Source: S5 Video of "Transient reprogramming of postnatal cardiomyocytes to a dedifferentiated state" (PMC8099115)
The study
The authors use an adenovirus (Ad-CMV-MKOS) to express Oct3/4, Sox2, Klf4 and c-Myc (OSKM) in cultured cardiomyocytes from 2-day-old Sprague-Dawley rats, and follow cell appearance, gene expression and contractile activity for up to 20 days. Some other experiments use mouse cells; the caption does not name the species here, but rat is most likely.

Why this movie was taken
It is the control at day 20 after transduction. The cells received Ad-CMV-Null, an adenovirus with an empty CMV promoter cassette and no OSKM; the paired movie shows Ad-CMV-MKOS cells at the same day. Standard dose was 5 PFU/cell. Starting cultures were more than 80% cardiomyocytes, with some non-myocytes. Single panel, transmitted light (appears to be phase contrast), no fluorescent marker; colours are not labels. Methods give a 20x objective on an inverted microscope for videos. No clock or scale bar is printed, and the frame interval is not stated. The black side bands are only video padding.

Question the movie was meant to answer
What do control-vector cultures look like at day 20, and what contractile activity, if any, do they show?

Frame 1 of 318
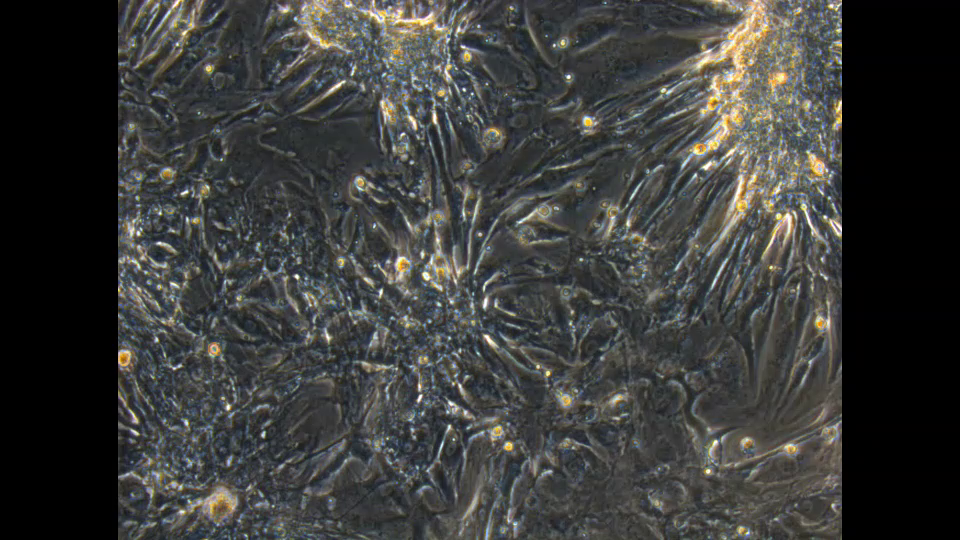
Neonatal rat heart cells (rat is most likely here) have spent 20 days with an empty adenovirus, so this culture shows what time, crowding and the vector do without OSKM. In other work, such cardiomyocytes spread, join through gap junctions and adherens junctions, and beat on their own: an action potential opens L-type calcium channels, the sarcoplasmic reticulum releases more calcium, and sarcomeres shorten until the calcium is pumped back. The minority non-myocytes, mainly fibroblasts, keep dividing and lay down matrix, while myocytes largely leave the cell cycle soon after birth.

The culture has become a mixed, uneven tissue. Cells have gathered into two thick, multilayered mounds, and elongated cells fan out from their edges like cables, an alignment that suggests sustained tension between mound and substrate. A smaller granular focus in the middle draws in similar spokes, and broad, thin cells, probably fibroblasts, occupy the ground between. Scattered rounded, refractile bodies are probably dying or loosely attached cells. Without a marker, shape alone cannot say which cells in the mounds are myocytes.

A still image cannot show beating. The test is whether the mounds and their cables shorten rhythmically, and whether separate areas do so together, which would indicate electrical coupling, or independently.

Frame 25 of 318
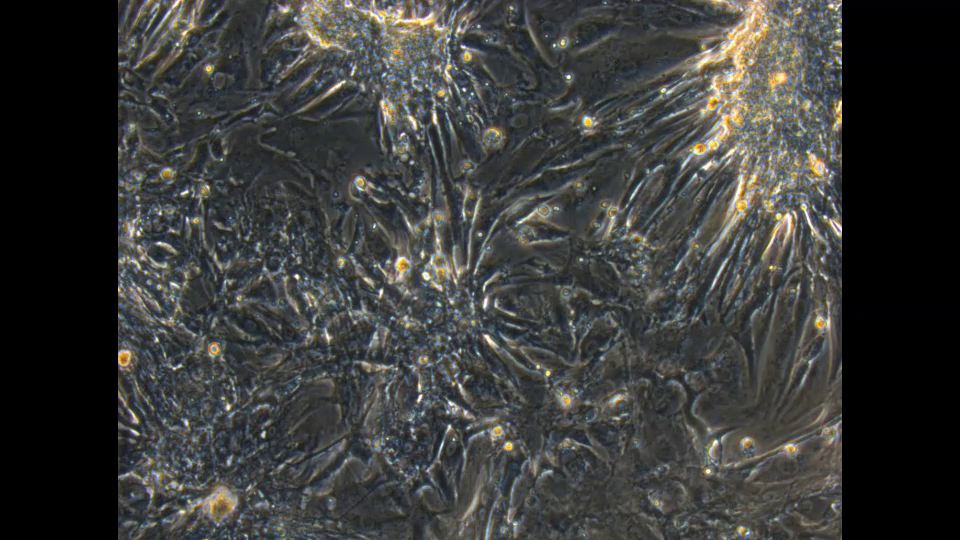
The culture as a whole is at rest, with no contraction shared across the tissue, although a few cells stir on their own. Both mounds keep their outlines, their cables neither shorten nor bow, and the rounded bodies riding on them stay in place. Within the first dozen frames, a bundle of elongated cells beyond the upper mound, above the left sheet, shifts slightly and returns, and cells at the upper edge of the central focus creep faintly over the first twenty frames.

So at least some cells are probably still excitable or able to release calcium, but nothing spreads. If the movie runs at ordinary video rate, the interval is only about a second and could simply fall between slow beats. Myocytes deep in a mound could also contract almost isometrically against matrix and neighbouring fibroblasts, so that calcium cycles with little visible shortening. Alternatively, few myocytes here may still be excitable, or fibroblasts may have overgrown them. The steady, straight cables fit sustained, non-rhythmic tension, probably carried by actomyosin stress fibres.

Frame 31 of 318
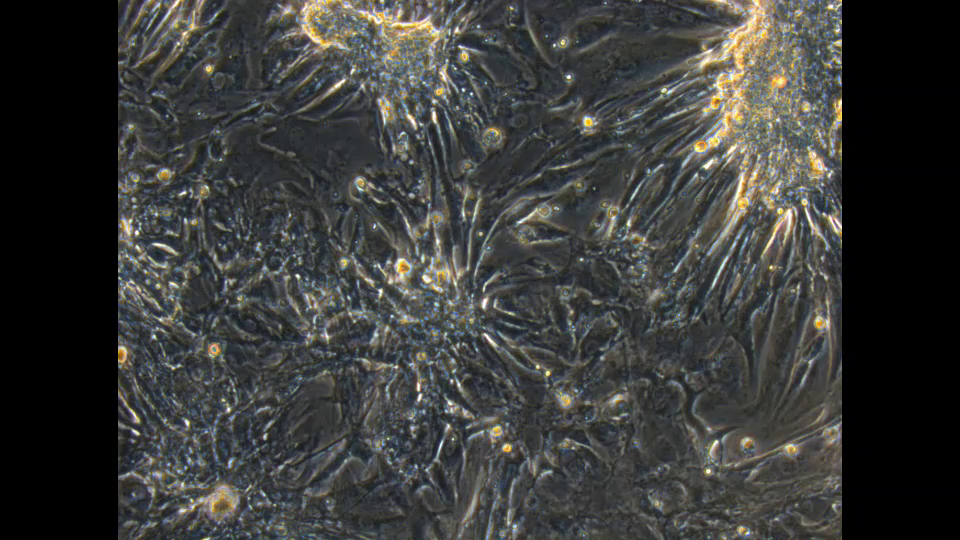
The myocytes are contracting. Both mounds, the central focus and the sheet to its left shift within about three frames. Rounded bodies on the flanks of both mounds move slightly inward, the fan of elongated cells below the right mound is drawn up toward it, and a body beside the focus is drawn in. Cells at the far left of the sheet move outward, and those below them converge on a small cluster in the lower part of the sheet, so each contractile area pulls on its own surroundings. Bodies resting on the thin, spread cells between the mounds barely move, so this is local pulling by tissue, not stage drift. The shift is still held at the end, so relaxation has not yet been shown.

Fast onset followed by a hold fits an action potential releasing calcium and sarcomeres shortening, and is much too quick for cell migration. The near-simultaneous start in separate areas suggests gap-junction coupling, although mechanical pull through the cables could add to it; each image is held for three frames, so faster spread cannot be ordered. My earlier suggestion that few myocytes here remain excitable now looks unlikely: the tissue was resting between beats. Whether the beats are rhythmic needs a return and a repeat.

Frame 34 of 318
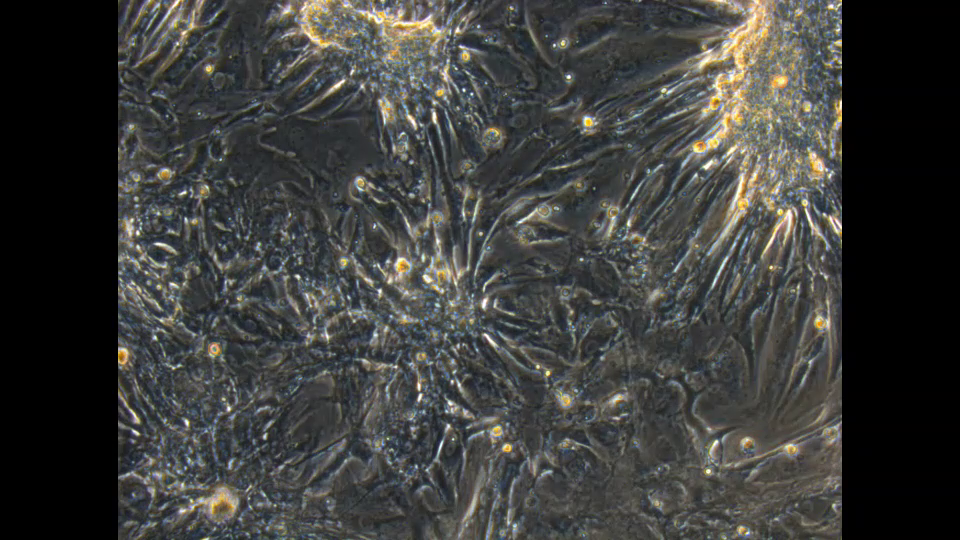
The contraction seen in the last note is beginning to release, first at the right mound and the left sheet. Rounded bodies on the flank of the right mound and at the far left of the sheet have given back roughly a fifth of their pull, the reverse of their earlier movement. The upper mound and the bodies next to the central focus have barely moved.

The fan of elongated cells below the right mound is still drawn up toward it, at full displacement, so these cells are not fixed anchors: the contraction carries them with it. The broad, thin cells further out move much less and probably hold the far ends of the cables through stress fibres and adhesions. The uneven start suggests that areas switch off at slightly different times, or that stiffer surroundings pull some back sooner. If this is relaxation, SERCA and the sodium-calcium exchanger would be lowering cytosolic calcium while stretched matrix and neighbours pull the myocytes back. A fuller return is needed to confirm it, and a second beat to show rhythm.

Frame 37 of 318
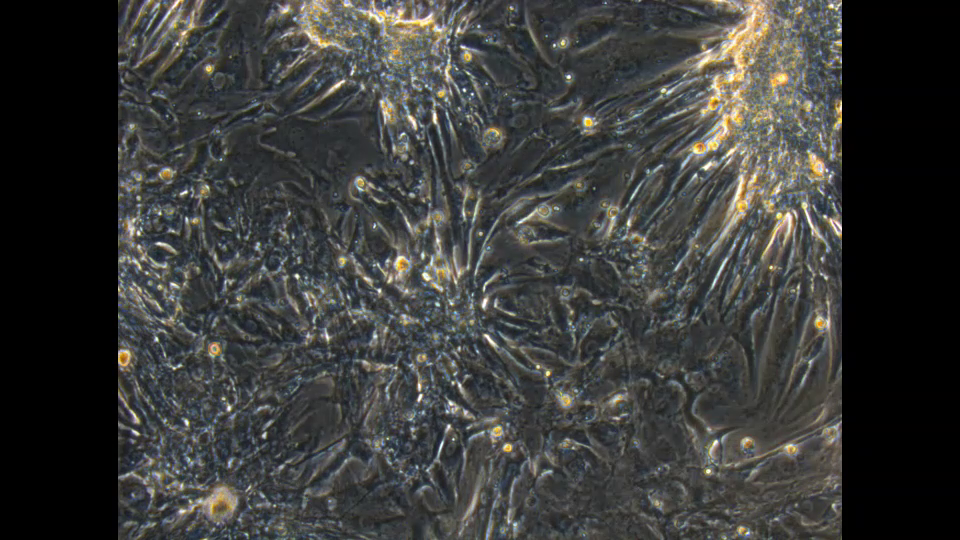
The myocytes are now relaxing, which confirms the release that began in the last note. A rounded body on the flank of the upper mound moves outward again, two beside the central focus drift away from it, and those at the far left of the sheet return toward the centre. The fan below the right mound slides back as well. These shifts reverse the earlier pull, while bodies on the thin, spread cells between the mounds barely move, so the tissue itself is recoiling.

The areas do not let go in step. The right mound and the left sheet have recovered about four fifths of their shift, while the central focus and the lower cluster of the sheet still keep more than half. A shared electrical trigger can start a contraction together and still leave different release times, because calcium clearance, cell thickness and the stiffness of the surroundings vary locally. Underneath, calcium is probably being returned to the sarcoplasmic reticulum by SERCA and expelled by sodium-calcium exchange, letting cross-bridges detach while stretched matrix and titin restore length. One contraction and release is a twitch; rhythm still needs a second.

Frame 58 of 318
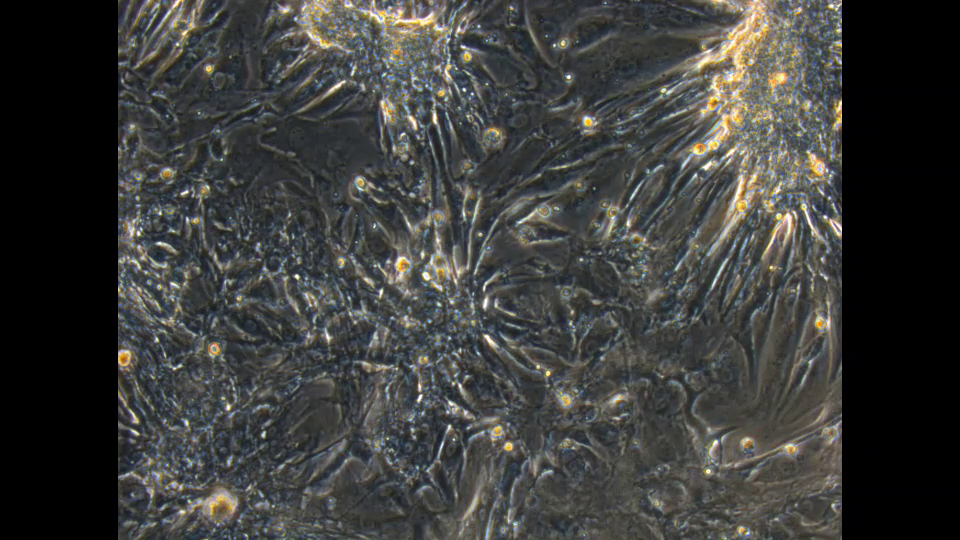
The myocytes finish relaxing and then rest, with no second twitch. The central focus and the lower cluster of the left sheet still held about half of their shift at the start; most of it is gone within six frames, and a slow tail fades over the following ten or so. The fan below the right mound also completes its slide back. The slow tail probably reflects the last calcium being cleared while matrix and titin restore length.

Between frames 52 and 55, a few cells just below the central focus shift slightly and stay shifted at the end, while the mounds and the sheet do not follow. This is a local event in a few cells, not a beat. It could be a calcium release confined to them or a cell firing without recruiting its neighbours.

During such a pause, calcium is probably low and most cross-bridges detached. In other neonatal heart cultures, pacemaker-like cells meanwhile depolarise slowly through the funny current and calcium-driven sodium-calcium exchange until one reaches threshold. Whether that happens here, and how regularly, needs a second clear pull.

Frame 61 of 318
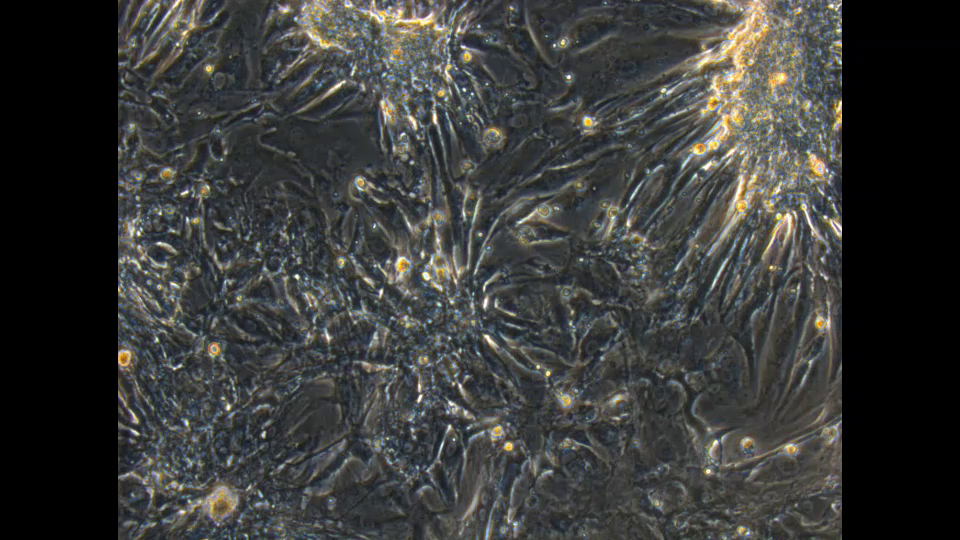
The myocytes as a tissue stay at rest, and no second twitch has begun. Rounded bodies on the flanks of both mounds hold their positions, as does the fan below the right mound; the crisper texture of the thin, spread cells is probably a compression refresh rather than a change in the cells.

The small shift just below the central focus has come back, so those few cells pulled and released within about six to nine frames without engaging their neighbours. As they let go, a small patch in the lower cluster of the left sheet shifts instead. Such local, unsynchronised movements could be calcium waves or lone firing in single myocytes, and they show that a cell here can act without the whole network following. The tissue-wide diastolic pause has simply lengthened. Calcium is probably still low in most cells, with the straight cables held by non-rhythmic tension in stress fibres and matrix. Rhythm remains untested.

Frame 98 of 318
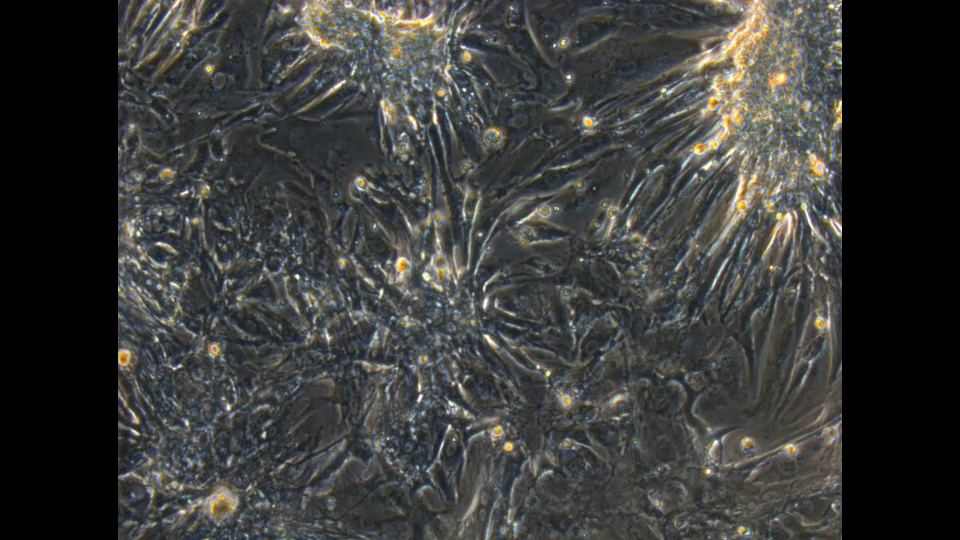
The myocytes rest for most of this interval, and then a second contraction begins in its last image. Until about frame 96 the mounds and the sheet hold their relaxed positions, although a few cells at the upper edge of the central focus pull and return between about frames 79 and 88, and the bundle above the left sheet stirs around frame 94. At the end, bodies on both mounds, beside the focus and in the left sheet have all started along the paths of the first twitch, by roughly a fifth to a third of its size. The right mound and its fan are slightly behind the upper mound, focus and sheet, a weak hint about where excitation arrives first.

The pause after the first release lasted nearly 60 frames, or some two seconds if the movie plays in real time at about 30 frames per second. Other neonatal rat cultures often beat faster, 129 per minute in one study [PMC3440323]. Slow firing could reflect weak pacemaker currents after long culture or cooling on the microscope. Fibroblast loading is possible too, although added myofibroblasts more often slow conduction and raise the spontaneous rate [PMC7904933]. These frames cannot separate them.

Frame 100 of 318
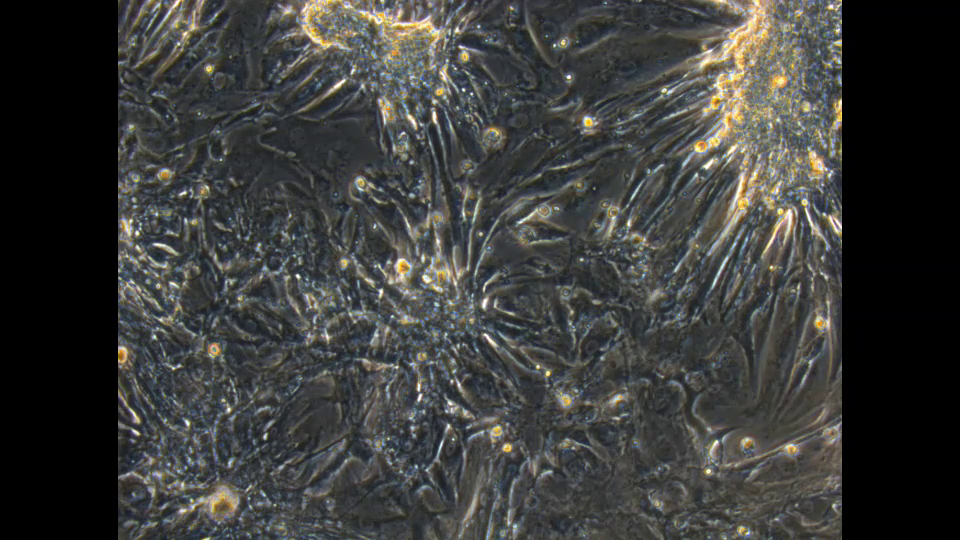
The second contraction, just starting in the last note, now completes its pull: this is the second twitch the earlier notes were waiting for. In the next image, rounded bodies on the flanks of both mounds move inward, one to the left of the central focus is drawn toward it, those at the far left of the sheet shift outward, and the fan below the right mound is drawn up. Bodies on the thin, spread cells between these areas barely move, so tissue is pulling locally.

The pattern, directions and size match the first twitch closely, so the same contractile areas have been recruited together again. That favours a shared trigger spreading through gap junctions, although the order of activation is barely resolved here and pull through the cables could contribute.

The two onsets are about 70 frames apart, or roughly 25 beats per minute if playback is real time at about 30 frames per second. A slow spontaneous rhythm now looks likelier than a sporadic event, but one interval cannot show regularity. Relaxation has not yet been seen.

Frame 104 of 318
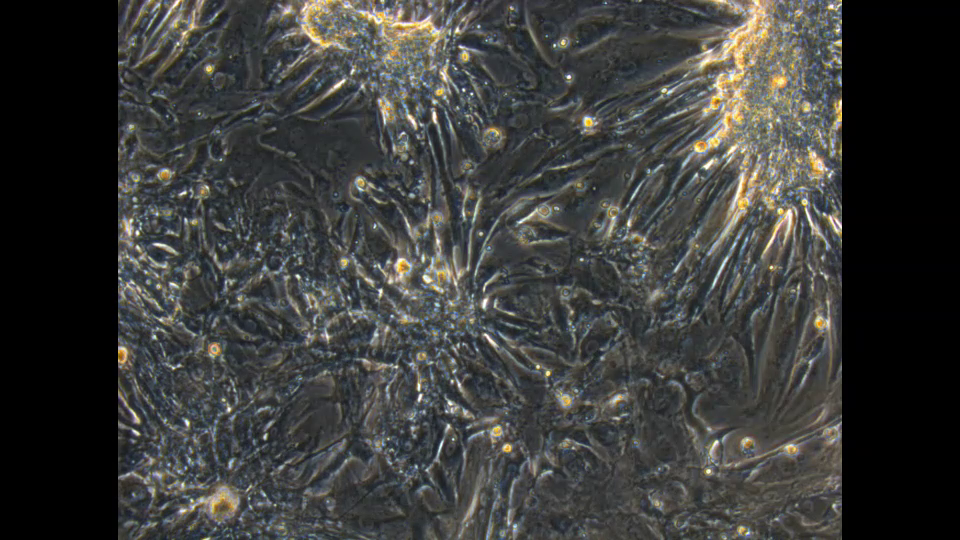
The myocytes appear to hold the second contraction, with little further shortening and no clear relaxation yet. Rounded bodies on the flanks of both mounds, beside the central focus and in the left sheet stay about where the pull left them. The granular tissue between the focus and the left sheet changes slightly in texture, but too little to tell late shortening from early release.

A quick pull followed by several frames of holding also marked the first twitch, where release became clear only about six frames after the pull was first seen. If playback is real time at about 30 frames per second, these four frames last roughly 0.13 seconds. During such a hold, cytosolic calcium has probably passed its peak, but enough remains on troponin to keep cross-bridges cycling, while anchored cells and matrix resist further shortening. Since force outlasts the calcium peak, recoil should lag behind calcium removal. It still has to be seen to complete this second beat.

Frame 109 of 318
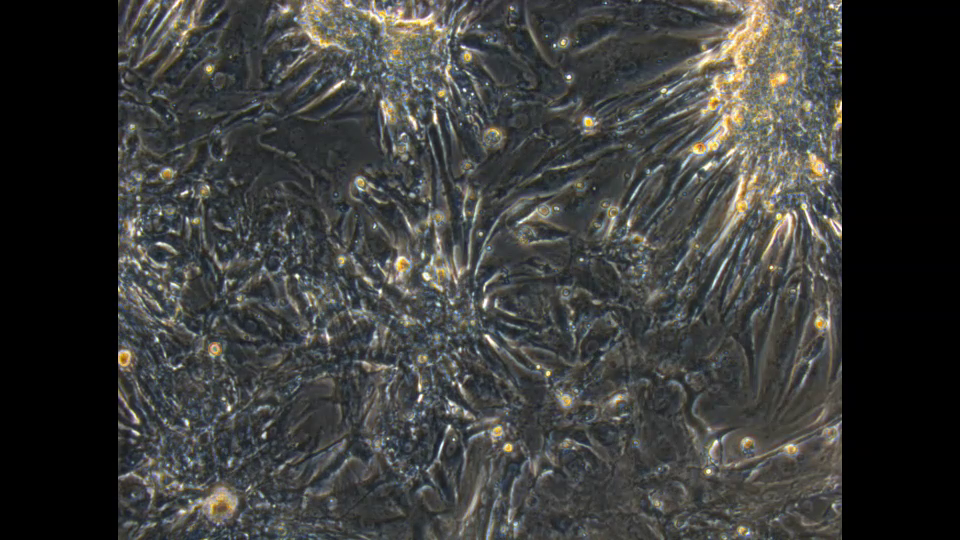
The myocytes are relaxing, which nearly completes the second beat. Rounded bodies on the flanks of both mounds move back outward, one left of the central focus drifts away from it, those at the far left of the sheet return toward the centre, and the fan below the right mound slides back. Bodies on the thin, spread cells between the mounds barely move. The release is under way within two or three frames and continues to the end, so it is more gradual than the pull.

This asymmetry is expected: calcium release switches sarcomeres on abruptly, whereas relaxation must probably wait for SERCA and sodium-calcium exchange to clear calcium and for cross-bridges to detach. As in the first beat, release is staggered: the right mound and the left sheet are almost back to rest, while the central focus and the lower cluster of the sheet still hold about two fifths of their pull. The repeat suggests a stable local difference in calcium clearance or stiffness rather than chance. This release also follows the first by about 70 frames, matching the spacing of the pulls. Control cells thus retain repeatable twitching at day 20, but regularity needs a third beat.

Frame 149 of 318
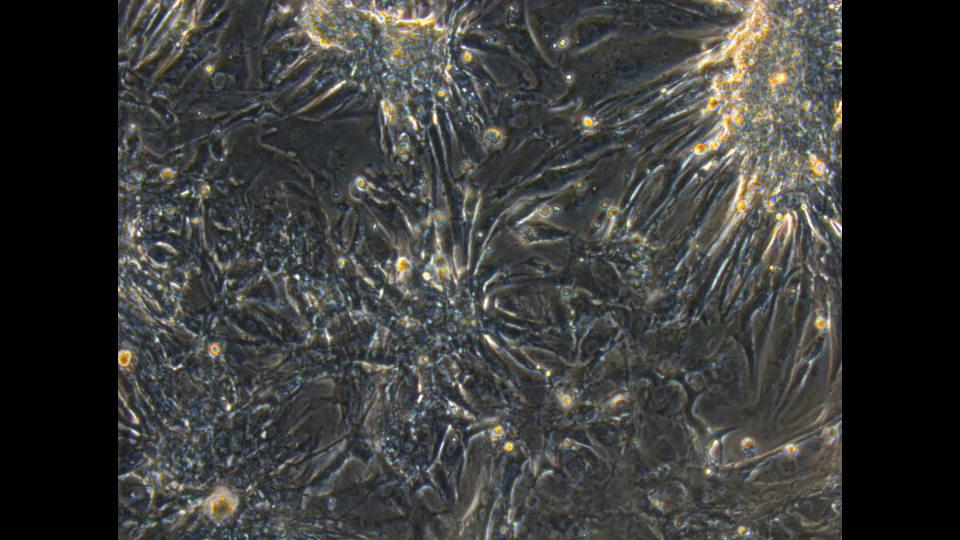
The myocytes finish relaxing from the second beat and return to rest, and no third pull appears. The central focus and the lower cluster of the left sheet give up their remaining shift within about six frames, followed by a slow tail to around frame 121, while the right mound and its fan were already back. After that both mounds and the sheet stay in their relaxed positions. The only clear activity is a faint shift of a few cells in the central focus around frame 130, too small and local to be a beat.

This silence fits the rhythm suggested by the first two beats: with onsets about 70 frames apart, the next is not due until around frame 170. No mound or sheet twitched as a whole in the meantime, which favours a shared trigger over several strong independent pacemakers, even though single cells can stir alone. Calcium is probably low and cross-bridges mostly detached, while pacemaker-like cells may be drifting toward threshold unseen. A pull on schedule would support a regular rhythm.

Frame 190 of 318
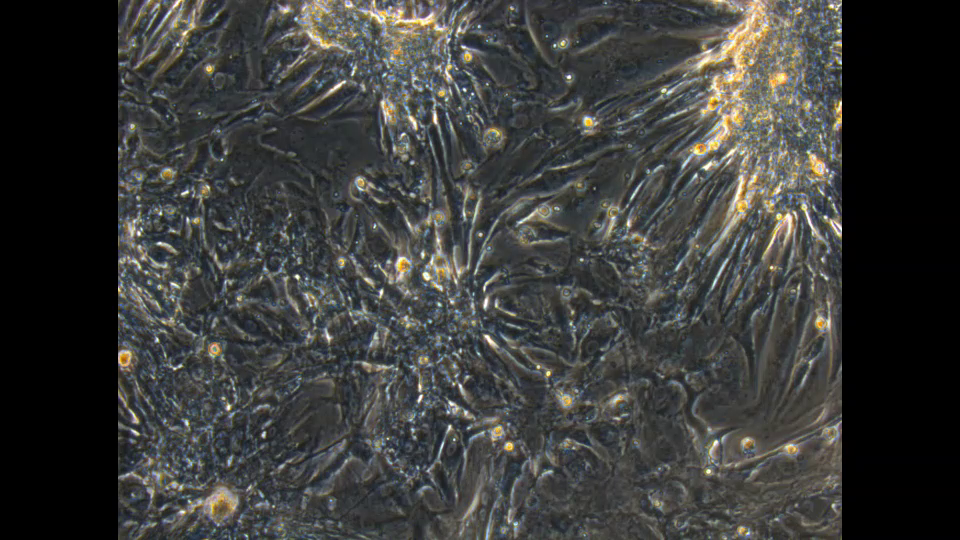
The myocytes show no third beat through the time when one was due, but small groups of cells act on their own. Cells at the upper edge of the central focus, and a neighbouring patch just after them, pull and return around frames 151 to 160, about half as far as a full beat moves them. The elongated bundle above the left sheet does the same around frames 166 to 172, as does a small patch of the upper mound. None of these recruits the mounds and the sheet together, and the long cables stay straight.

The pause since the second onset is now about 90 frames, longer than the roughly 70 between the first two, so the steady rhythm of about 25 beats per minute that I suggested looks wrong; firing is slower or irregular. Weak diastolic currents may bring pacemaker-like cells to threshold at variable times. Alternatively, a cell may fire and fail to spread, and the local pulls could be just that. They could also be calcium waves: when store calcium passes a threshold, release spreads within a cell and depolarises it through sodium-calcium exchange, often too weakly for an action potential [PMC8409902, PMC6062622].

